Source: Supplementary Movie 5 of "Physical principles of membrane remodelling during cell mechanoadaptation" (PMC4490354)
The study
The authors stretch adherent cells on flexible membranes, or change the osmolarity of their medium, and film how the plasma membrane responds to changes in cell area and volume.

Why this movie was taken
It compares two substrates under the same stretch. Mouse embryonic fibroblasts express pEYFP-mem (called YFP-mb in the caption), a fluorescent membrane marker, shown in greyscale. Top: cell on a fibronectin-coated polyacrylamide gel, through which water can flow. Bottom: cell on a soft, hydrophobic silicone elastomer. Both are attached to a stretchable PDMS membrane. Cells are filmed before, during and after 6% equibiaxial strain held for 3 min; printed labels give the time and state (such as "relaxed"), from 1 min to 10 min. White squares mark the zones enlarged in the insets at right (two for the top cell, one for the bottom). Scale bar 20 µm. Brightness is not corrected for photobleaching, which is increased by re-centring and refocusing when stretch is applied or released.

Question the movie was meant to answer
Does the cell membrane change in appearance during and after a period of stretch, and does this depend on the substrate under the cell?

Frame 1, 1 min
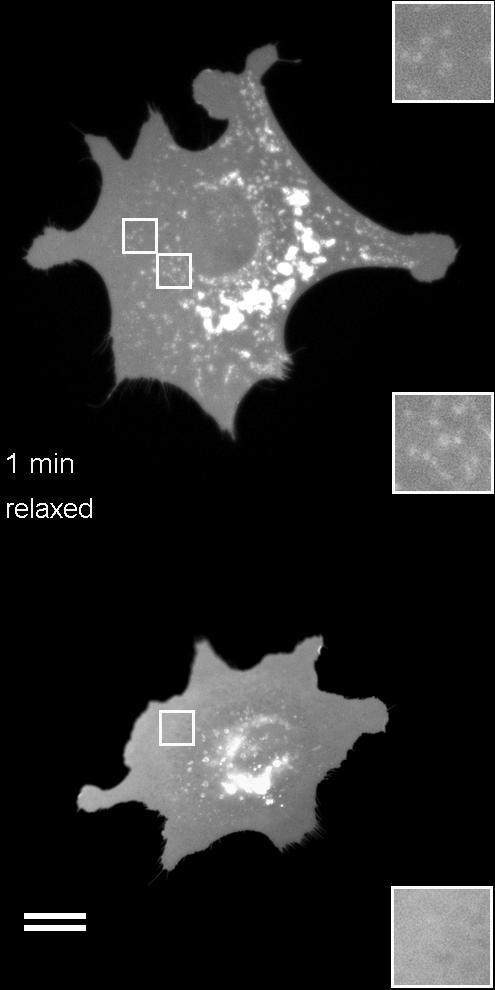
Each fibroblast is a thin, contractile sheet whose plasma membrane is pinned to the substrate at adhesions and coupled to the actin cortex beneath. The lipid bilayer tolerates only a few percent of elastic area strain before rupturing, so a cell whose area grows must draw on folds, ruffles or internal membrane, and when its area shrinks it must store or internalise the surplus. A 6% equibiaxial strain adds roughly 12% to the area of substrate beneath the cell; how much of that the cell follows depends on whether its free edges hold or slide inward. The substrates differ in where liquid trapped under the cell can go: water can drain through polyacrylamide but not through hydrophobic silicone, which could alter the shape that surplus membrane takes.

Both cells are now relaxed and well spread, with concave edges drawn taut between anchored protrusions and fine retraction fibres at some margins. The membrane marker fills each cell fairly evenly, as expected for a flat surface membrane, and concentrates near the nucleus in what are probably Golgi and endosomal compartments. The cell on the gel already carries small puncta in both enlarged zones, probably vesicles, though small surface folds are possible. The enlarged zone on silicone is almost featureless. These are the baselines against which any stretch-induced structures must be judged.

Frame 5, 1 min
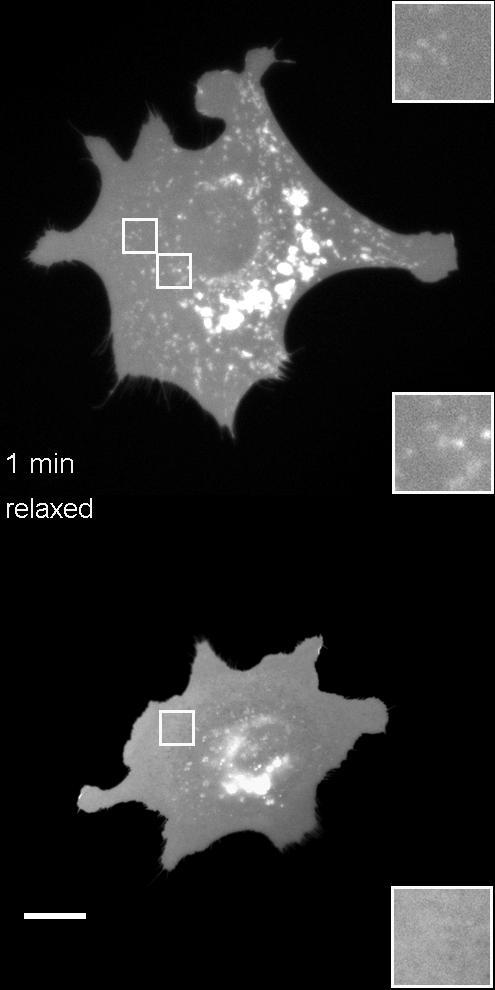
Both cells are still relaxed, and the cell on the gel is turning over its internal membrane without any imposed strain. In its two enlarged zones the membrane-marked puncta change arrangement within what is still the first minute. A few brighten, notably in the zone nearer the nucleus, while others fade or leave. This mobility favours endosomes or other transport vesicles, probably carried along microtubules, over fixed surface folds, although slight focus drift could account for some of the brightness changes.

The same cell's edge is also active. The rounded lobe brightens briefly at its rim, probably a small ruffle doubling the membrane there, and the long arm on the opposite side of the nucleus from the enlarged zones squares off at its tip, so actin is remodelling the ends while the concave edges between them hold steady.

The cell on silicone keeps its outline, and its enlarged zone stays smooth. Moving puncta are therefore background on the gel, and only new structures appearing with the strain step would count as a response.

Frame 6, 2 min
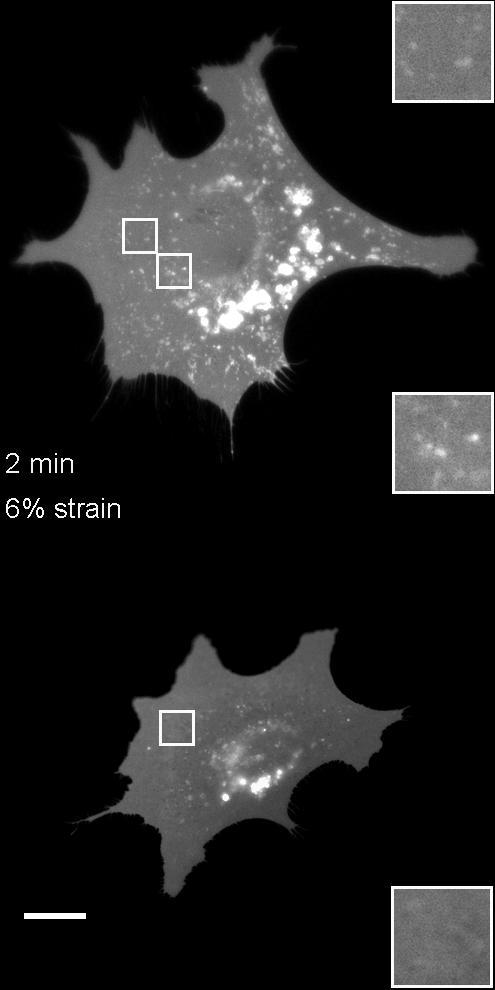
Both fibroblasts are now under 6% strain, and their anchored tips have moved outward with the substrate, so the adhesions held while the edges between them slid inward. The span between opposing tips grows by about 7% on the gel and at least as much on silicone, yet the area each cell covers barely changes (about +1% on the gel, none on silicone). On the gel, the opposing arms lengthen, the rounded lobe becomes angular and the retraction fibres draw out. On silicone, the rounded margin nearest the enlarged zone becomes concave between sharp corners, the blunt-tipped arm beside it thins to a fibre, and a protrusion on the opposite side pulls back. Cortical tension has probably drawn these free edges in, so each cell changes shape rather than scaling up with its support, and much of the membrane needed over the stretched body could have come from the retreating margins.

Neither cell shows tearing or new surface structures in the enlarged zones: puncta persist on the gel and the silicone zone stays smooth. Small folds and ruffles may also contribute; the bright rim on one silicone-cell protrusion has disappeared, consistent with a ruffle flattening. Stretching could dilute the marker, but bleaching and refocusing prevent reading that from the dimming, including that of the perinuclear compartments.

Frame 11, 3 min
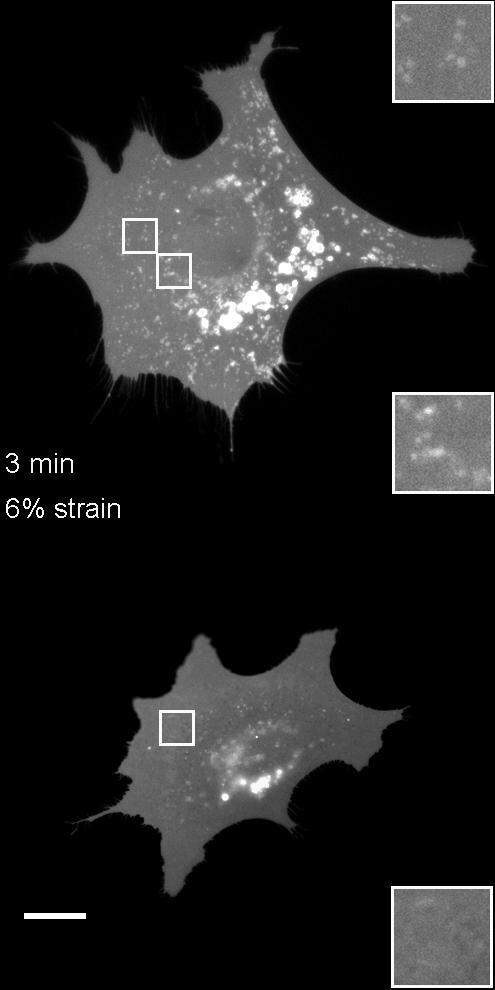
Under sustained strain, both fibroblasts hold their stretched shape: the adhesions stay anchored, the concave edges remain taut and the covered area stays constant, with no tearing and no new surface structures. Whatever redistribution the strain step required therefore seems to have been completed by the time the stretched cells were first seen.

On the gel, membrane traffic continues. The brightest punctum in the zone nearer the nucleus stays almost still at first, then travels about 3 µm in roughly 30 s, broadly away from the nucleus, while its neighbours rearrange more modestly. This directed run strengthens the case for a transport vesicle, probably motor-driven, over a surface fold. Some large perinuclear bodies now resolve as rings, suggesting swollen endosomes or lysosomes with marker in their limiting membrane, although sharper focus helps reveal them. The tips of the two opposing arms pull back slightly and show short spikes, probably retraction fibres, again partly clarified by focus.

The enlarged zone on silicone remains smooth, so holding the stretch has not yet produced a substrate-dependent membrane response.

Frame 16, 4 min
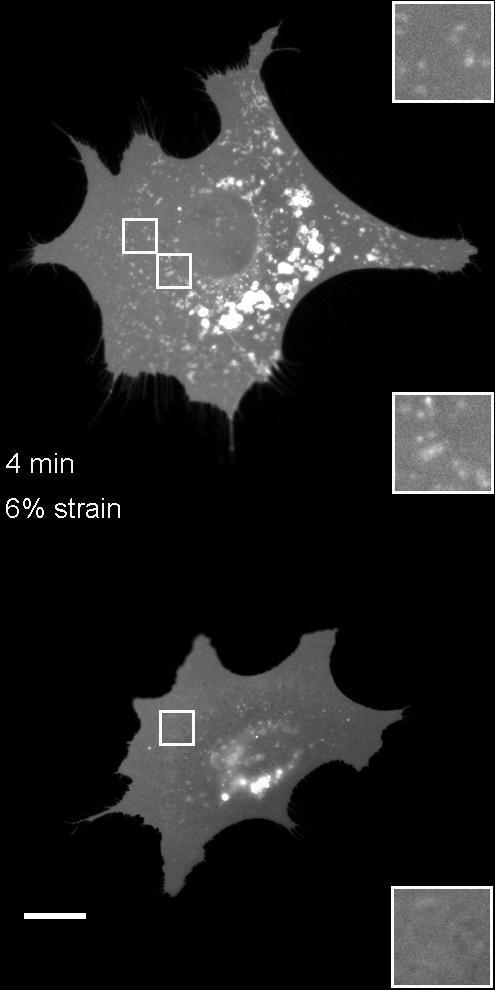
About two and a half minutes into the hold, the fibroblast on the gel has settled into a mechanical steady state: its adhesions keep their grip, its concave edges keep their curvature and its covered area stays constant, as expected if tension and adhesion balance. The tips of the two opposing arms become slightly more tapered and spiky, probably local retraction that leaves fibres at old attachments, though a focus change may contribute.

Membrane traffic in this cell continues without a clear surge. Small puncta reshuffle in both enlarged zones, while an elongated bright structure nearer the nucleus stays roughly in place and the large perinuclear bodies barely move. At the end of the interval, a thin membrane-marked thread runs from near these bodies toward the spiked margin. It is probably a tubular endosome or carrier drawn along a microtubule, but the marginal fibres blur slightly in the same frame, so a tubule or surface fold lying higher in the cell may simply have come into focus. One appearance cannot link it to strain.

The silicone cell can be judged only at the start of this interval, when its outline is unchanged and its zone smooth; its panel then repeats images from earlier in the hold. Its unchanged look is therefore no evidence that its membrane stayed still.

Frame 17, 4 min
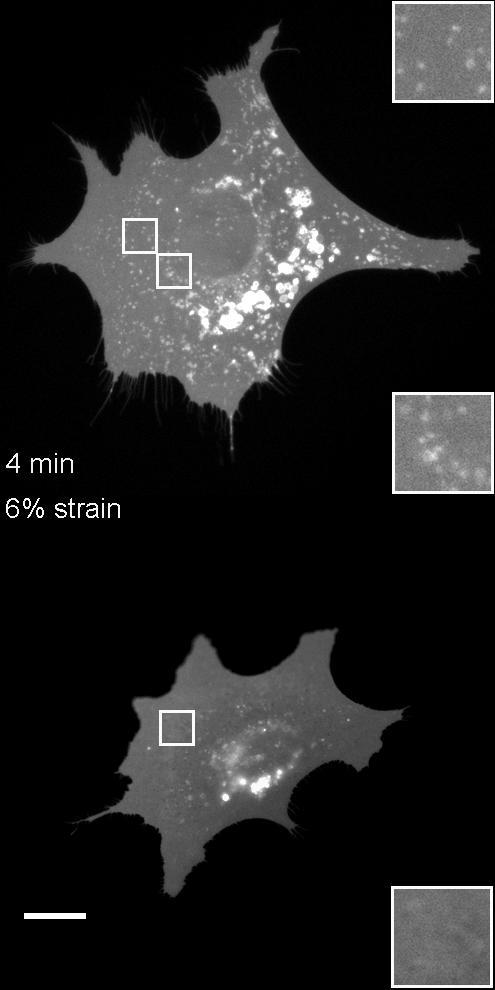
Late in the hold, the fibroblast on the gel goes on moving its internal membranes while its stretched shape stays fixed. The thin thread between the large perinuclear bodies and the spiked margin is gone about 15 s after it was seen, while the retraction fibres beside it persist and look sharper. A tubular endosome or carrier could have retracted or broken up in that time, but because the focal plane has shifted back toward the base of the cell, the thread may only have left the plane. Its lifetime, and so the choice between tubule and fold, stays open.

In the zone nearer the nucleus, the elongated structure gives way to a compact cluster of puncta. It may be a tubule dividing, or several neighbouring vesicles that shift or sharpen until they can be told apart. Puncta in the other zone also rearrange, but neither zone shows a new class of structure, so this still looks like the traffic present before stretch.

On the gel, then, sustained strain has produced no visible surface response. For silicone this frame adds nothing, because its panel repeats the first image taken under strain.

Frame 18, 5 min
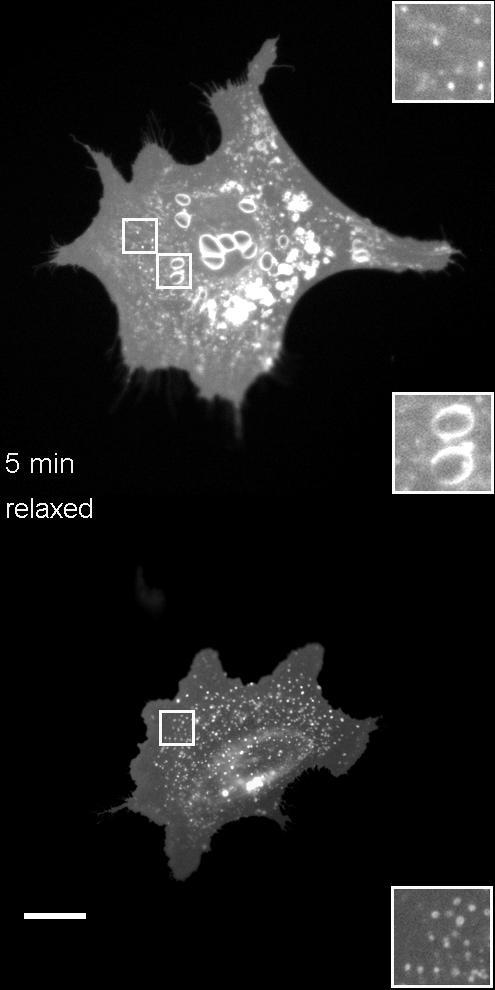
Release leaves both fibroblasts with surplus membrane, and the two substrates give very different storage forms. The adhesions carry the cells inward: their covered areas drop by about 14% on the gel and 16% on silicone, to less than before the stretch, the silicone cell's taut margins slacken and its arms become blunter. Across its body, but sparsely in the peripheral arms, hundreds of membrane-marked spots about 1 µm wide appear where the surface was smooth. These are probably small folds that take up excess membrane. They could be invaginations from the base holding pockets of trapped liquid, or evaginations from the upper surface, which made up most such spots in dermal fibroblasts after stretch release (PMC10569792); this view cannot tell. Some form rows, perhaps guided by the cortex or adhesions.

The gel cell instead acquires far fewer, larger dilations: rings roughly 3–9 µm across around and across the nuclear area, with others in the long arm. Their bright rims and dimmer interiors fit fluid-filled compartments bounded by plasma membrane. Water expelled as the gel recoils probably inflates them from below. Swollen endosomes are less likely, given their sudden appearance, but cannot be excluded. A few sharper puncta in the outer zone could be small folds or existing vesicles.

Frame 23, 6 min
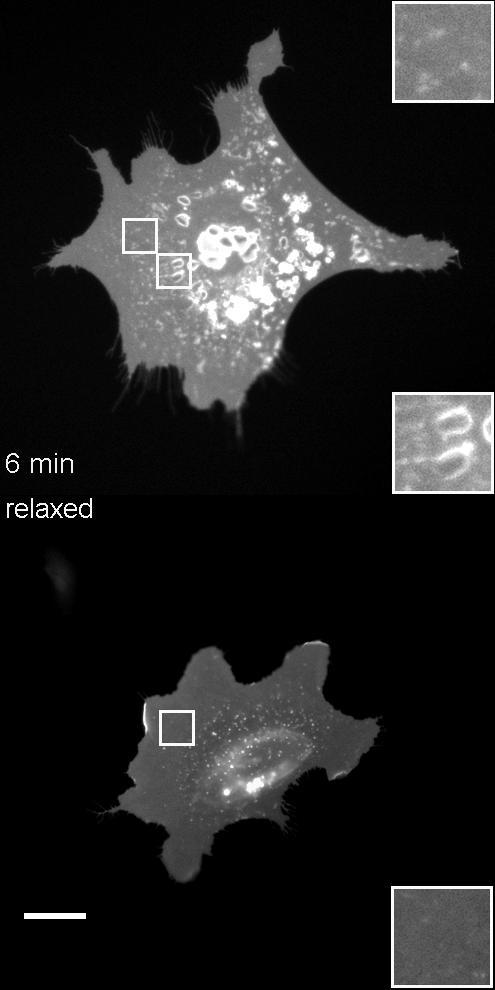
Within about a minute of release, the fibroblast on silicone clears most of its small folds, so they are temporary stores rather than lasting damage. The spots fade where they formed, emptying the enlarged zone and outer lamella first: about three quarters of those around the nucleus still stand out, against a third farther away. The clearing probably needs active actin remodelling and cortical tension; in the study's companion movie, ATP-depleted cells keep their spots for minutes, and other work ties the resorption to actin (PMC10569792). A bright rim appears at the edge beside the enlarged zone after about 30 s, then others on several protrusion tips. These are probably ruffles, and with the edges re-spreading (area up about 7%) they take up some of the freed membrane.

On the gel, the dilations recover more slowly and unevenly. The cluster across the nucleus keeps growing for about 45 s, adding lobes and spreading by roughly half, before it begins to shrink, so liquid was probably still entering or redistributing. A new ring also opens between the inner zone and the nucleus. By the end, the paired rings in that zone have shrunk toward open arcs and several neighbours narrow, consistent with draining. The outer zone loses its sharp puncta almost at once, favouring small folds over existing vesicles, although a focus shift could contribute.

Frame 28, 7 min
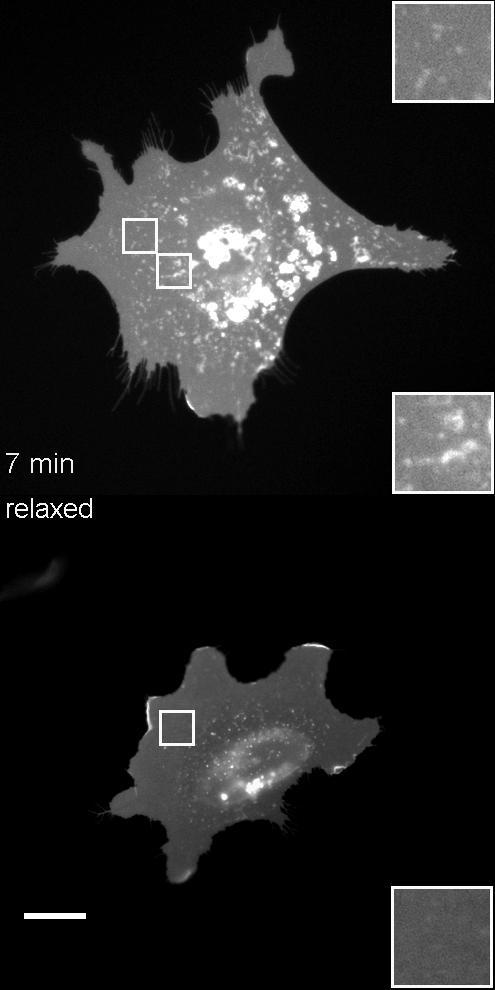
The fibroblast on the gel is now draining its dilations, and they collapse inward. In the inner zone, the upper open ring shrinks to a small loop and then a knot of puncta, while the lower one closes into a bright streak that begins to break up. Isolated rings beside the nucleus also shrink to spots, and the large cluster over it contracts as its dark interiors nearly close. Shared, gradual deflation strengthens the case for liquid-filled plasma-membrane compartments, probably squeezed by cortical actin as liquid returns to the gel; the nuclear cluster's earlier extra lobes were probably only a transient stage. The bright remnants suggest that membrane is still crumpled or being internalised.

The silicone cell has little left to clear: its enlarged zone stays smooth and only scattered perinuclear spots persist, some probably ordinary vesicles. Its edge remains active, with one arm swelling into a lobe, another narrowing with a bright tip, and rims persisting. A similar rim appears late on the gel cell's lobe, probably another ruffle.

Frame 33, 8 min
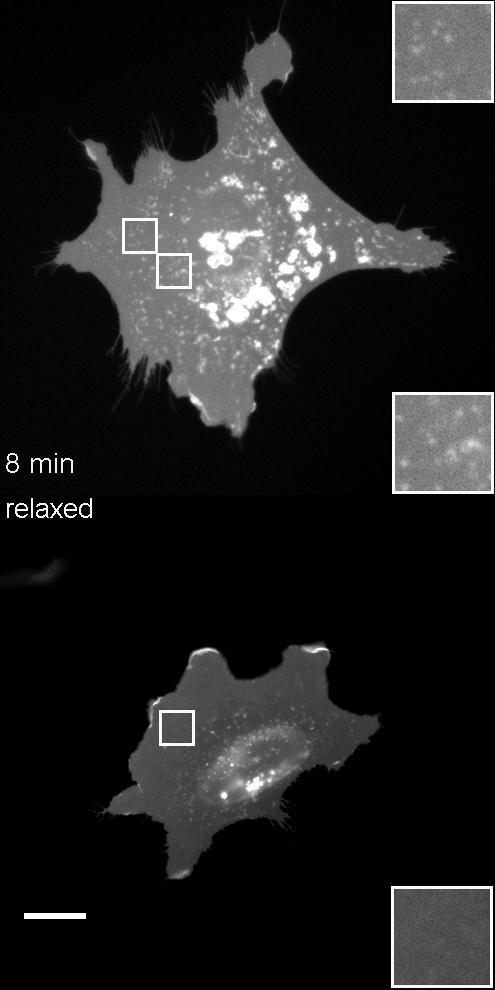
The fibroblast on the gel is finishing the collapse of its dilations, and their membrane remnants disperse. In the inner zone, the bright streak breaks into a row of puncta that dim until only a few faint spots remain, as expected if crumpled membrane is flattened back into the surface or carried off as vesicles; the marker cannot distinguish these. The cluster over the nucleus loses its lacy upper lobes and shrinks to a divided bar and a few rounded bodies, two with dimmer centres. The rounded bodies separate out of the collapsing cluster itself, over a nuclear area that was bare before release, so they are probably the last undrained pockets or dilation membrane being internalised rather than older endosomes exposed beneath.

Its edge is now advancing. The lobe carrying the bright rim pushes forward along its retraction fibre, while the rim becomes a thicker streak with flat lamella beyond it. Two other protrusion tips gain brief bright rims. Actin polymerisation is probably driving protrusion, with ruffles folding back.

The silicone cell's enlarged zone stays smooth. Its ruffling shifts between sites: one protrusion gains a bright rim, while those beside the zone and on the opposite side weaken. This suggests ongoing edge activity, rather than fixed membrane stores.

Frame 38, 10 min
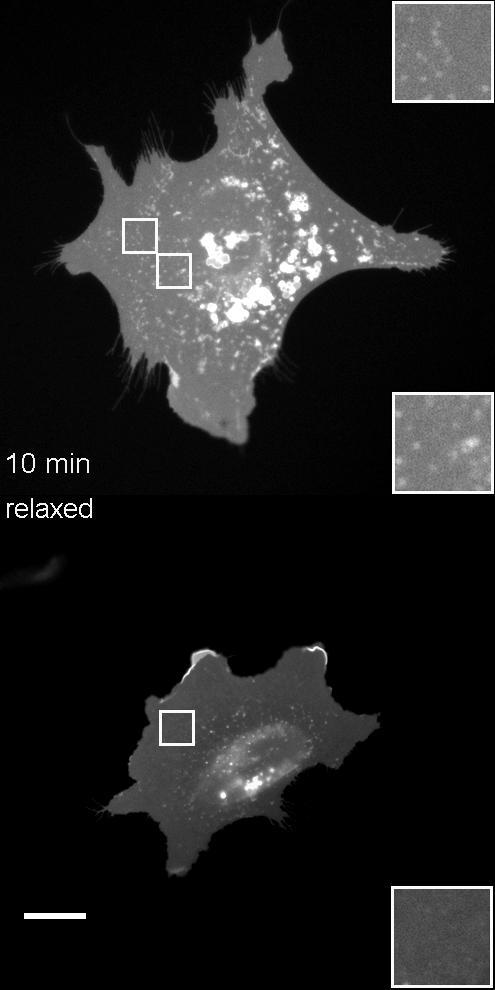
Five minutes after release, the release-induced structures are largely gone from both cells, and most visible remodelling has moved to the edge, although neither cell has regained its pre-stretch footprint: the gel cell covers about 94% of it and the silicone cell about 87%. Surplus membrane has therefore probably been folded, internalised or kept in ruffles rather than fully spread again. On the gel, the lobe beside the comb of retraction fibres goes on advancing: the old ruffle streak breaks up behind its margin while flat lamella fills the notch in its outline. A new, brighter ruffle then rises at the lobe's base, thickens and begins to fade, all within about a minute. This fits repeated cycles of actin-driven protrusion and folding back. A small dark spot appears and persists in the new lamella, perhaps a thin patch or a gap.

Over the nucleus, the lumps of the divided bar shrink slowly. The rounded bodies stay in place while their centres dim and the lower one widens, and another dim-centred body shows beside the bar. They are probably lasting remnants of the dilations, open or internalised. Both enlarged zones hold only faint, shifting puncta, as before stretch.

On silicone, the zone remains smooth as one ruffle spreads along the edge toward it and another curls around its protrusion tip. Ruffling at this stage need not be a response to stretch.

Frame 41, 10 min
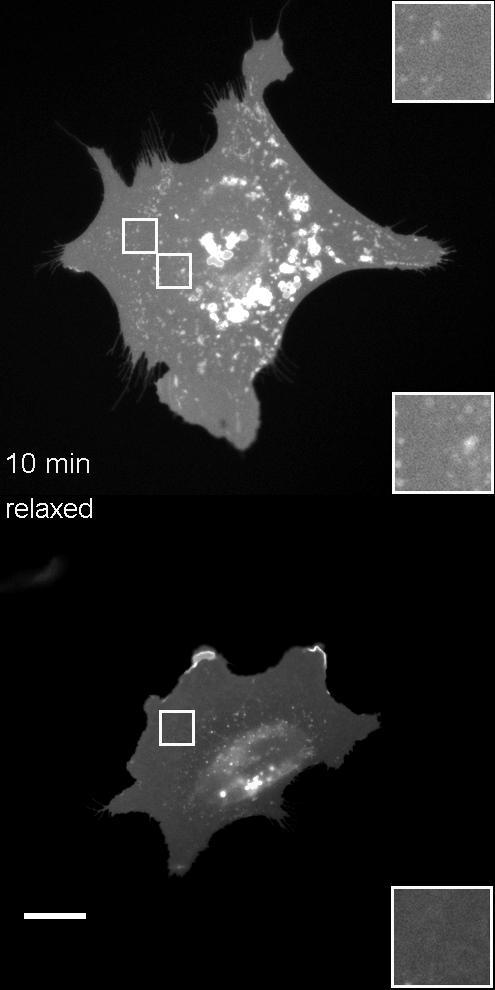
Both fibroblasts go on with edge remodelling, with no sign of the release-induced structures re-forming. On the gel, the lobe now widens sideways at its base. The ruffle there breaks into short streaks, and flat lamella grows several micrometres beyond it into the notch beside the retraction fibres, while the lobe's opposite flank bulges out more slightly. Probably actin pushed out new lamella as the folded membrane flattened or was left behind. The small dark spot persists, so it is a stable local feature. A faint rim also appears at the cell's outermost tip beyond the enlarged zones, probably a small ruffle.

Over the nucleus, one dim-centred body pulls apart from its neighbour and rounds up, and the bright lumps beside them shrink a little further. This fits dilation membrane closing off into separate compartments, though the marker cannot show whether they are still open to the outside. Puncta in both zones only shift and dim or cluster, as before stretch.

On silicone, the ruffle that had spread toward the zone shortens back to its protrusion tip and folds into a compact band. The zone stays smooth, so its recovery holds, but the cell's footprint remains about 13% below its pre-stretch value.

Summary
A fibroblast's plasma membrane is anchored at adhesions and coupled to the actin cortex, and it stretches little elastically, so changes in footprint must be met by taking up or storing membrane. At 1 min both cells are relaxed; the gel cell already carries mobile puncta, while the enlarged zone on silicone is smooth. Under 6% strain (2–4 min) adhesions hold and the tips spread apart, but free edges are drawn in, so the covered area barely changes and no tearing or new surface structures appear. Retreating margins, small folds and ruffles could all supply the stretched body.

Release, seen at 5 min, cuts the footprint by about 14% on the gel and 16% on silicone and leaves surplus membrane. The silicone cell forms hundreds of spots about 1 µm wide, probably small folds, most of which fade within about a minute. The gel cell forms fewer rings, roughly 3–9 µm across, probably dilations filled with water expelled from the gel. Those over the nucleus grow for about 45 s more, then collapse to bright remnants by about 7–8 min. The enlarged zones then look much as before stretch, although bright bodies remain over the gel cell's nucleus, the edges keep ruffling, and the footprints end at about 94% (gel) and 87% (silicone) of their starting values.

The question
Yes to both parts: the membrane's appearance changes, chiefly on release, and the change differs between these two cells. Stretch reshapes outlines without new surface structures. At 5 min, large rings appear on the gel and many small spots on silicone. By 7 min the silicone zone is smooth while the gel zone still holds remnants; by 10 min both zones have largely recovered.

The movie answers clearly that the appearance changes, but only partly why it differs. It shows one cell per substrate, and the two materials may differ in coating and stiffness as well as permeability. Late in the hold the silicone panel repeats earlier images, so slow changes there would be missed. Without a liquid marker or side view, trapped liquid is inferred, and the small spots could be invaginations or upper-surface evaginations (PMC10569792). A companion movie of hypo-osmotic recovery shows the opposite pattern, dilations on silicone but none evident on gel, which suggests that where water is released and can drain matters more than a fixed preference of either substrate. Bleaching and refocusing rule out quantitative comparisons of absolute brightness.

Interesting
1. Bright, partly dim-centred bodies remain over the gel cell's nucleus at 10 min, where none were present before release. They separate out of the collapsing ring cluster, so dilation remnants or newly internalised membrane are likely (moderate confidence). An extracellular dye added before release and quenched or washed out afterwards, plus lysosome labelling, could separate these.

2. After release, edge activity rises: silicone-cell tips gain bright rims and a gel-cell lobe advances. Companion cells on other substrates show similar rims, while none are evident in an ATP-depleted cell, which also keeps its spots. Falling membrane tension may promote actin-driven protrusion, but one rim existed before stretch (low to moderate confidence). Tether-force measurements, a Rac reporter and unstretched controls would test this.

3. Release structures are unevenly placed: gel dilations favour the nuclear region, and silicone spots are sparse in the arms, sometimes form rows and clear last near the nucleus. Adhesions, cortex or drainage distance may set these sites (pattern fairly sure, cause uncertain). Imaging paxillin and actin together, on adhesive micropatterns, would help.

